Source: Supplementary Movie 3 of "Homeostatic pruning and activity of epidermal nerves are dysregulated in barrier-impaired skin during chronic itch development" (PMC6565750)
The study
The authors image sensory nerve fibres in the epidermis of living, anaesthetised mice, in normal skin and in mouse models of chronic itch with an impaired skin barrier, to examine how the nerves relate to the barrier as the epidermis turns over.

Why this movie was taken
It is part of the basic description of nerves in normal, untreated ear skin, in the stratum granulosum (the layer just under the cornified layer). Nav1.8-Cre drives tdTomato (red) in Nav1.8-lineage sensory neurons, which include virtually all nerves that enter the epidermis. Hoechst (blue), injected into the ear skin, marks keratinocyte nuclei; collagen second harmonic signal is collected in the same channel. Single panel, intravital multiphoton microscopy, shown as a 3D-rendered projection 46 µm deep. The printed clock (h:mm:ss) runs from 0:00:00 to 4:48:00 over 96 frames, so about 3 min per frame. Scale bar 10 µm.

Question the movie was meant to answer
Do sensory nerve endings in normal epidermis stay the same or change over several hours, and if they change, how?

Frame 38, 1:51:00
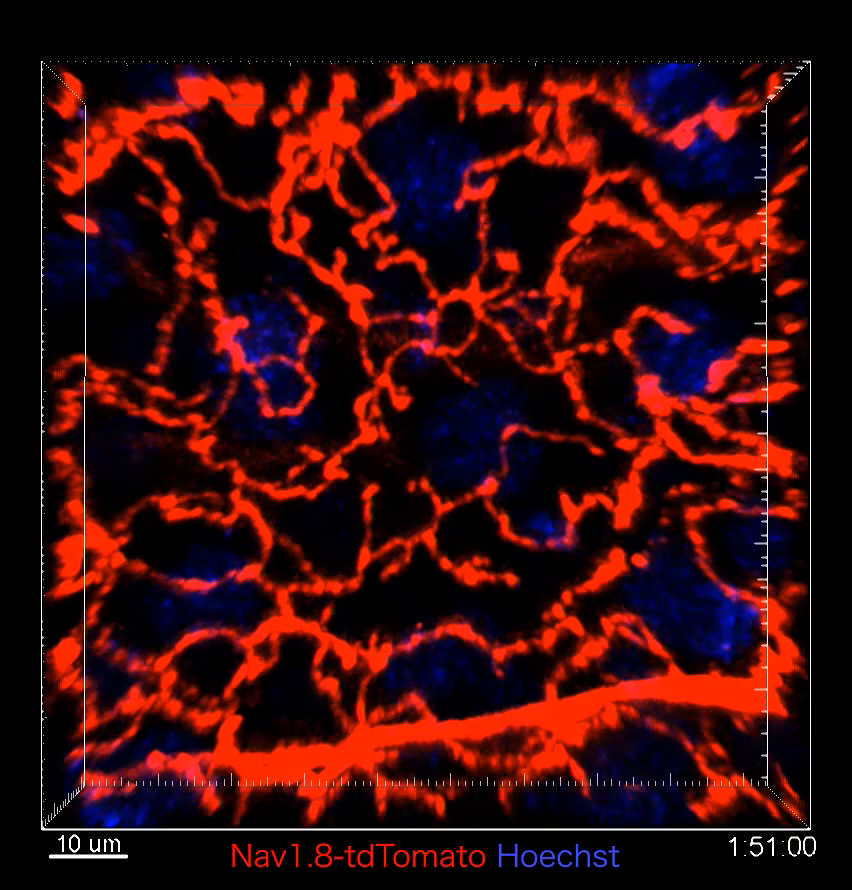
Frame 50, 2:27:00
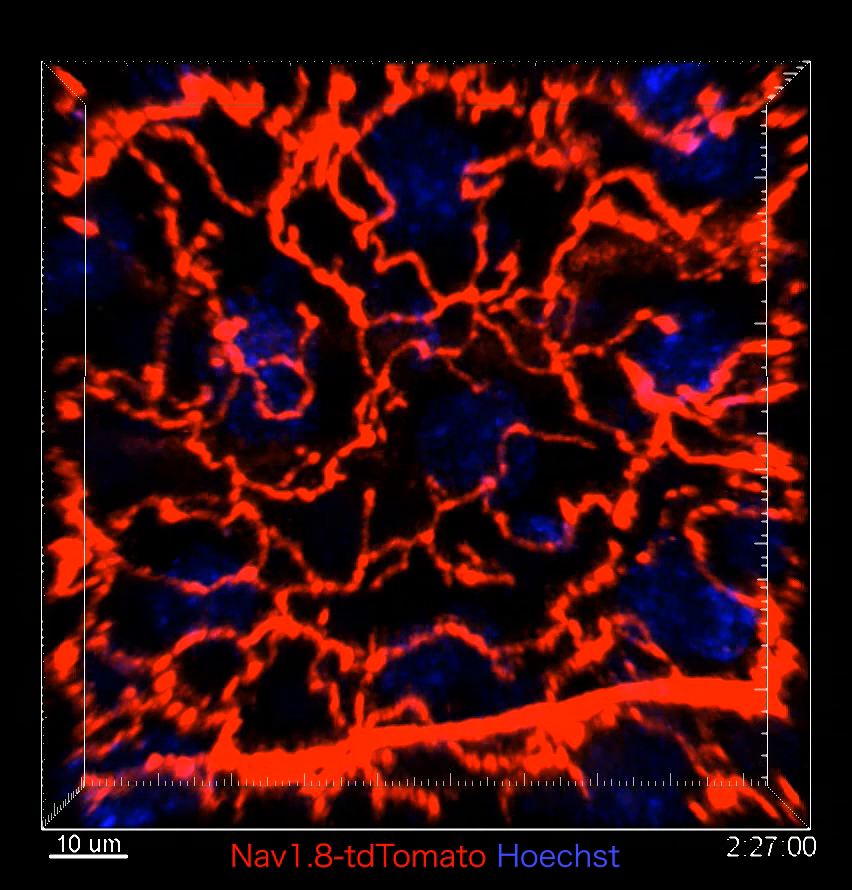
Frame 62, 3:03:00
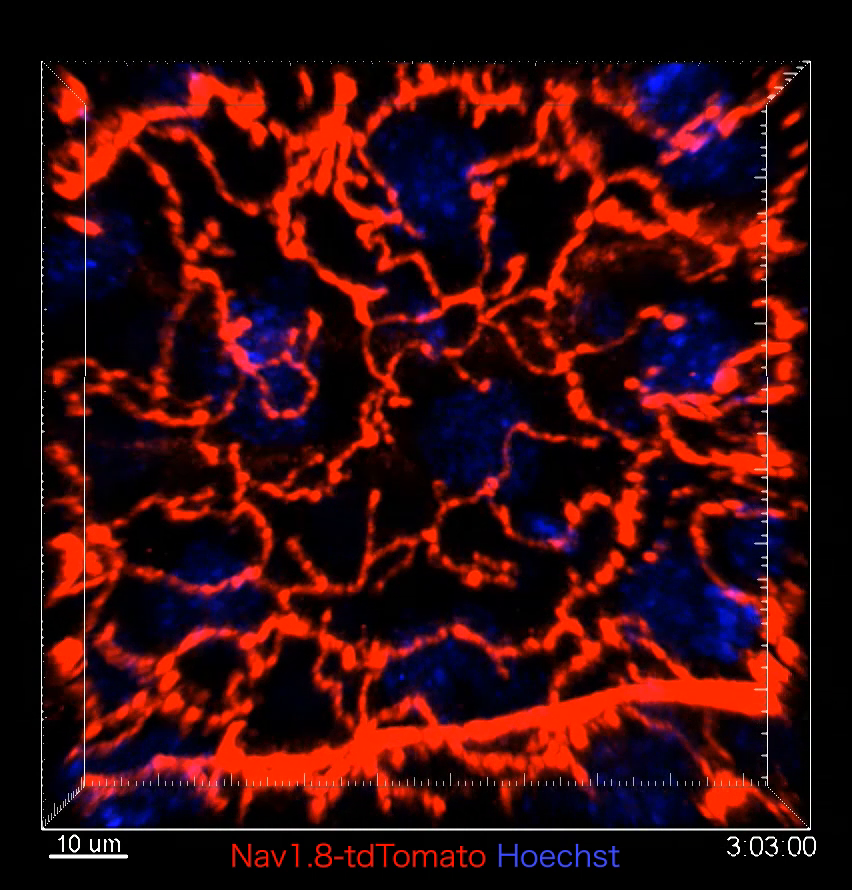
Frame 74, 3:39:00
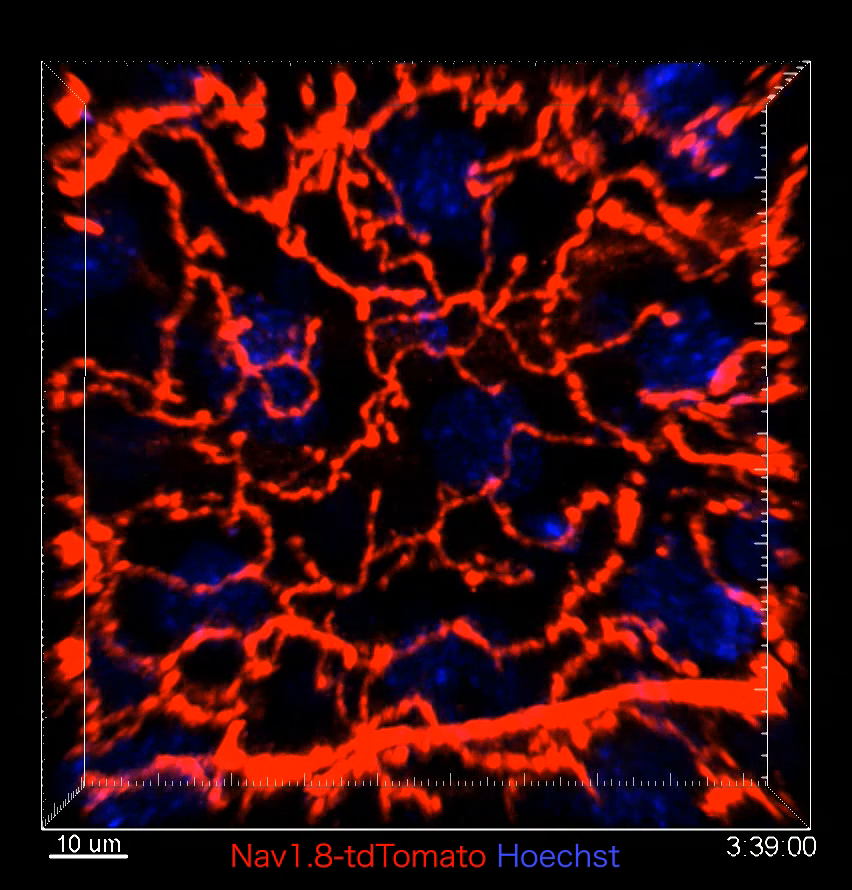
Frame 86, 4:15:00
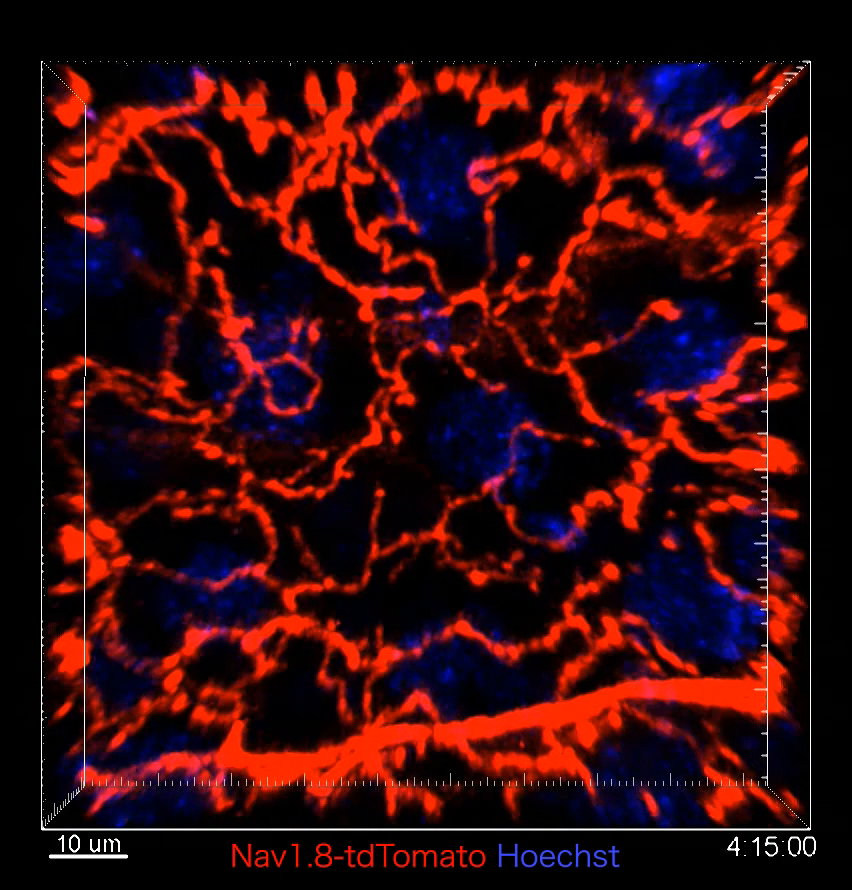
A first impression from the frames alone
Lost branches come back along the same routes, as if the path is kept. Seen: the hanging arm reaches down at about 1:36-2:18, fades to a ghost at about 2:24-3:06, returns as a row of beads along much the same line at about 3:39-3:54, and is weak again by 4:03-4:18. The inner-flank link is lost by 0:57 and refills the same border at about 2:09. The fork is bridged again from about 3:54. Inference: reuse at three sites suggests a lasting track, such as a fixed intercellular groove, an adhesive trail, or a remnant neurite too thin to see, rather than free exploration. The alternative is that these strands never left and only thinned or moved in depth.

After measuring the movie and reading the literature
Nerve branches thin and fade rather than regrow
In one movie of living mouse ear skin, none of the three places where nerve branches seemed to vanish and regrow along old routes showed a clear loss followed by a return: most strands stayed faintly visible, and the two stretches that truly went had not come back when the movie ended.

The tests that matter come first. Path reuse requires that a branch be absent and then return: 0 of 3 named sites show this clearly. It predicts that vacated space refills more than matched unused space: 0 of 4 movies show a reliable excess. Comparing lateral offset of regrown and first-time branches could not be run, because no named branch was clearly lost and regrown; z-stacks and membrane labels are unavailable.

The hanging arm is two strands. The right one grows down until about 2:00, then dims. Its lowest part reaches the neighbouring background by frame 73 and stays there; its upper parts never vanish, and the uppermost brightens again near the end, from 85-98 to 131-137. That late brightening runs against a pure fade, but it is not return of a lost branch. The beads at 3:39-3:54 belong to the left strand. Once connected at frames 29-30 its weakest point stays at 36 or more, and is 61-190 during the supposed ghost phase. The apparent return at that time is a switch between strands.

The flank link thins sharply at 0:54-0:57 and flickers at 26-139, thickens about 2:09, then breaks at frame 51 (about 2:30) and stays at 16 or below to the end. So the measurement recognises a true loss, and that loss is not refilled; the remnant fragments and shrinks. Minima of 26-29 leave room for very brief breaks. The fork thins after frame 56 and partly recovers but never falls below 58.

Across the field, a first test with overlapping windows suggested more return than expected in Movie 3 at 1-2 um (1.39) and Movie 4 (3.78), against a deficit in Movie 12. With non-overlapping windows and tile-level resampling the ratios are 1.17 (0.83-1.51) in Movie 3, 1.39 (0.25-3.07) in Movie 4, 1.20 (0.62-1.86) in Movie 5 and 0.73 (0.53-0.94) in Movie 12.

The paper shows extension, retraction and pruning (Figs 3 and 4) and, in what I read, no route-reuse claim. In zebrafish, injured lateral-line axons regrow along their original path with Schwann cells present, whereas older injured skin axons avoid their former territory.

Seen: fading, thinning and recovery of strands that mostly remain, plus two stretches lost without return. Inferred: change in calibre or depth within a saturated 46 um projection. The cause is untested. These statements cover three sites in one normal-skin movie; path memory is not supported.

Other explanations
(a) Reuse of a lasting track (groove, trail, remnant). About 4%. Needed tests: absence before return (came out against, 0 of 3 sites); field-wide excess of return (came out against, 0 of 4 movies); lateral offset of regrown versus first-time paths (cannot be run, since no named strand was clearly lost and regrown). In its favour: a first version of the field test with overlapping windows gave 1.39 (1.22-1.56) in Movie 3 at 1-2 um and 3.78 (1.25-8.78) in Movie 4, and off-time intensity was higher at returning pixels. With non-overlapping windows and bootstrapping over 100-px tiles the excess is not reliable: Movie 3 1.17 (0.83-1.51), Movie 4 1.39 (0.25-3.07), Movie 5 1.20 (0.62-1.86), Movie 12 0.73 (0.53-0.94); with an 18-to-36-min longer absence Movie 3 is 0.98 (0.66-1.33).
(b) Short tip reversal. About 6% as a contributor at the sites; one clear example elsewhere, a tip withdrawing by about frame 67 and reaching back at 84-93.
(c) True retraction or pruning: explains the flank after frame 51 and perhaps the lower right arm; explains loss, not return.
(d) Bleaching, drift: mean red falls from about 72 to 55; contributes to fading, does not explain local differences.

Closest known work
Nearest opened paper: PMC6565750 (source, opened in part): same movie; extension, retraction, pruning; no path-memory claim. What is left as new: nothing that the data support.
PMC2805760 (opened in part): injured sensory axons in older zebrafish larvae avoid their former skin territory, with a speculated persistent 'ghost'; opposite sign, injury, territory scale.
PMC3780720 (opened in part): zebrafish lateral-line axons regrow along their original path and stray without Schwann cells; same-route regrowth known, but in an injured nerve over a day.
PMC8200473 (review, opened in part): epidermal sheaths stabilise neurites in fly and worm.
PMC6450671, PMC10791129 (abstract openings from search only): epidermal ensheathment of neurites; no regrowth test seen.

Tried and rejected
Automatic path for the right arm jumped onto the left strand; replaced by a straight path with control strip, then split into four parts, which corrected my first statement that the whole arm only fades. First flank bottleneck gave zeros from an indexing error; rerun. Field test versions: all never-used pixels as control (excess in Movies 3 and 4, none in 12); distance-matched neighbours with overlapping windows (excess in Movie 3 at 1-2 um and Movie 4, deficit in 12); non-overlapping windows with tiles (no reliable excess). In a check stricter settings for Movies 4 and 5 gave ratios of 1.67-3.65 with intervals spanning 1, resting on few tiles. Eight of nine largest 'lost then returned' patches in Movie 3 were viewed, three more densely: short (2.4-3.7 um) shifting branches or crossings, one tip reversal. Six searches found no study of route reuse by resting mammalian epidermal endings, which is not proof of absence.

